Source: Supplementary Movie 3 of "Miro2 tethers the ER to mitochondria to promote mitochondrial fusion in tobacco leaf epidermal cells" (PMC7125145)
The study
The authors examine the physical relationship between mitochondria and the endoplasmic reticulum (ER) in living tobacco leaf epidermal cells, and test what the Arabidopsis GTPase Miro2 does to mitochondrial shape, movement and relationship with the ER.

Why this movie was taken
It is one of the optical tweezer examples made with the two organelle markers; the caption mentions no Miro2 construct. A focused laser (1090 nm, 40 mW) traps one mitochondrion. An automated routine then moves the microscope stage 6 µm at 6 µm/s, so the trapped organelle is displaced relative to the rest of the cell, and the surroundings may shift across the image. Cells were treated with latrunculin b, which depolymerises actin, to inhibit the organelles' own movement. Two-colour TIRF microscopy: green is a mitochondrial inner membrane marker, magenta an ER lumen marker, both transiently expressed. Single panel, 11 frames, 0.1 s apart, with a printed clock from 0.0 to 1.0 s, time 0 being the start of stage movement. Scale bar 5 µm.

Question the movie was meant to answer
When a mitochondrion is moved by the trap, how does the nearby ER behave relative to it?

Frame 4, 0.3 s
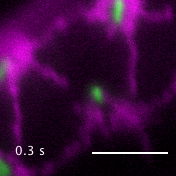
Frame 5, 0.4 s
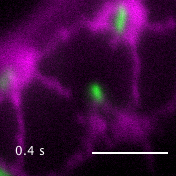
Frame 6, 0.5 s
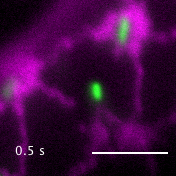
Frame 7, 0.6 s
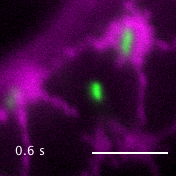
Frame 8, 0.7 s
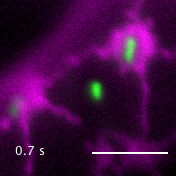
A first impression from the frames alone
ER drawn out behind the mitochondrion separates from it and retracts over about 0.3 s. Seen: at 0.3-0.5 s faint ER lumen signal extends just over 1 µm past the old patch margin and converges at the trailing end of the trapped mitochondrion. At 0.5 s a small gap opens. From 0.6 to 0.8 s the drawn-out ER retreats toward the lobes by roughly 0.8 µm beyond the cell's own motion, fast at first and then slower. Inference: a local link between ER and mitochondrion was loaded and then failed, and the membrane relaxed against viscous resistance. The retreat at a time when the stage was still moving is the informative part, because neighbours that simply separated need not show stored tension. Entrainment by flow, or an ER margin caught on the organelle, could also deform and relax.

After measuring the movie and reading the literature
Stretched ER lets go and springs back
In the one pull filmed where a mitochondrion comes free, a thin tent of the neighbouring ER is drawn out behind it by just over a micrometre, lets go, and shrinks back by about 0.8 µm in a third of a second, which suggests that the membrane had been stretched.

This rests on one event: 1 of 1 filmed detachment, with no repeat available. The tests that would name the cause (inert particle, membrane marker, tether loss, force calibration) cannot be run here.

The first reader saw ER drawn out behind a laser-pulled mitochondrion, separating and springing back. The pixels bear this out. With the cell's motion removed, the ER tip advances to 1.25 µm beyond its old margin by 0.5 s, then retreats 0.81 µm by 0.8 s, at 3.5, 2.6 and 2.0 µm/s. The retreat does not change with any bleed-through correction tried, and two control margins put through the same measurement stay within 0.2 µm. The structure is a two-armed tent, meeting at the mitochondrion's trailing end. One detail changes: at 0.5 s the link is thin rather than absent; a clean gap exists at 0.6 s.

Was the membrane under tension? Probably, about 80%. It retreats while the mitochondrion moves away, opposite to drag in a wake, and the mitochondrion's tilt of 20 degrees halves as the link thins. Against this stand several measurements. The lag of the mitochondrion falls in the same way in Movie 2, where the ER remains attached, so it says nothing about release. Lobe brightness falls by about a fifth, so a little of the apparent retreat could be dimming. A nearby ER spike drifts slightly sideways, so flow is not absent.

What held the two together is open. Up to 0.3 s the ER edge lies level with or ahead of the mitochondrion's centre, which suits an ER margin snagged by a mitochondrion in the cleft as well as it suits adhesion. I rate an attachment at about 50% and snagging at about 35%. Nothing here concerns Miro2. Slowing suits relaxation against drag, but four points do not prove it.

Movie 2, the only other trap movie, is the contrast: the same pull draws a tubule of over 5 µm that holds, so it has no release to compare.

The paper presents this movie as detachment and counts such events at 22%. Fig. 1b shows the drawn-out arm and then its absence, skipping the retraction; Fig. 4 and Supplementary Fig. 4 give percentages only. Detachment of trapped Golgi from ER and retraction of broken ER branches are in print. What remains is a timed retraction of plant ER after one mitochondrion comes free: a new case of a known kind. Its practical point, that a 'detached' score can hide a loaded attachment that failed, is shown for this pull only.

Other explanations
1. Snagged margin (about 35%). The mitochondrion starts in the cleft and pushes a bridging ER edge until it slips past. For: two-armed arch, starting position, and the ER edge level with or ahead of the mitochondrion's centre up to 0.3 s. Against: at 0.4 s the apex is at the trailing tip, though ER above or below is unresolved. Tension would still be stored.
2. Entrainment by flow, then relaxation (about 12%). For: viscous cytoplasm, fast pull, and a small one-way sideways drift of the nearby ER spike (up to 2.6 px). Against: apex stays on the mitochondrion until release; return is against the wake; control margins stay within 3 px. The spike and margins are further off or beside the path, so they are weak controls for flow. Return would still need elasticity or anchoring.
3. Imaging artefact (about 5%): drift, bleed-through, dimming. Registration and bleed-through are excluded as the main cause. Lobe brightness falls by about a fifth by 0.6 s and could shave the tip, but control margins measured by the same threshold do not recede.
4. Tearing of ER with a fragment carried off (about 10%, can overlap with the above). ER-channel signal on the freed mitochondrion is at bleed-through level: neither shown nor excluded.

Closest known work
NEAREST: PMC5853478 Osterrieder 2017 (opened, selected passages). Trapped Golgi bodies in Arabidopsis leaf cells lose their ER connection; the ER tubule sometimes follows with a gap; detachments are counted. Different organelle; no retraction curve in the passages read.
PMC7125145 (source, opened): same event scored as detachment, without kinetics.
PMC6876568 (opened, passages): retraction speeds of disconnected ER branches in COS-7 cells and viscous drag in pulled nanotubes. Same physics; breakage of ER, not release from an organelle.
PMC4809892 Sparkes 2016 review (opened): trapped Golgi remodel ER; peroxisome motion after trap release was modelled. There the organelle moves back, not the ER.
PMC7218140 (opened, passages): review of plant tweezer work, no such measurement in the passages read.
Not read: Gao 2016 (PMC4704594, not in the collection) and Sparkes 2009 'Grab a Golgi', which may show ER retraction.
LEFT AS NEW: a timed, cell-frame retraction of plant ER after one mitochondrion comes free.

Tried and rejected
First registration hit its search limit at 9 px per frame; redone with a wider search. Edge values for frames 10-11 are corrupted by the scale bar. Mitochondrial lag as a gauge of release was rejected because it also falls in Movie 2 while attached, and stage speed varies. Tilt in Movie 2 is uninformative: that mitochondrion is almost round. Tip readings at 0.1-0.3 s are less certain because ER and mitochondrion overlap; the 0.2 s value jumps by up to 9 px with bleed-through coefficient. The lobe brightness at 0.7 s is contaminated by the scale bar, and the last Movie 2 link value is an image-edge failure. Brightening of the trapped mitochondrion from 0.4 s could be a focus change. Eight literature searches found no measured ER retraction after organelle release in plants; they match titles and abstracts only.

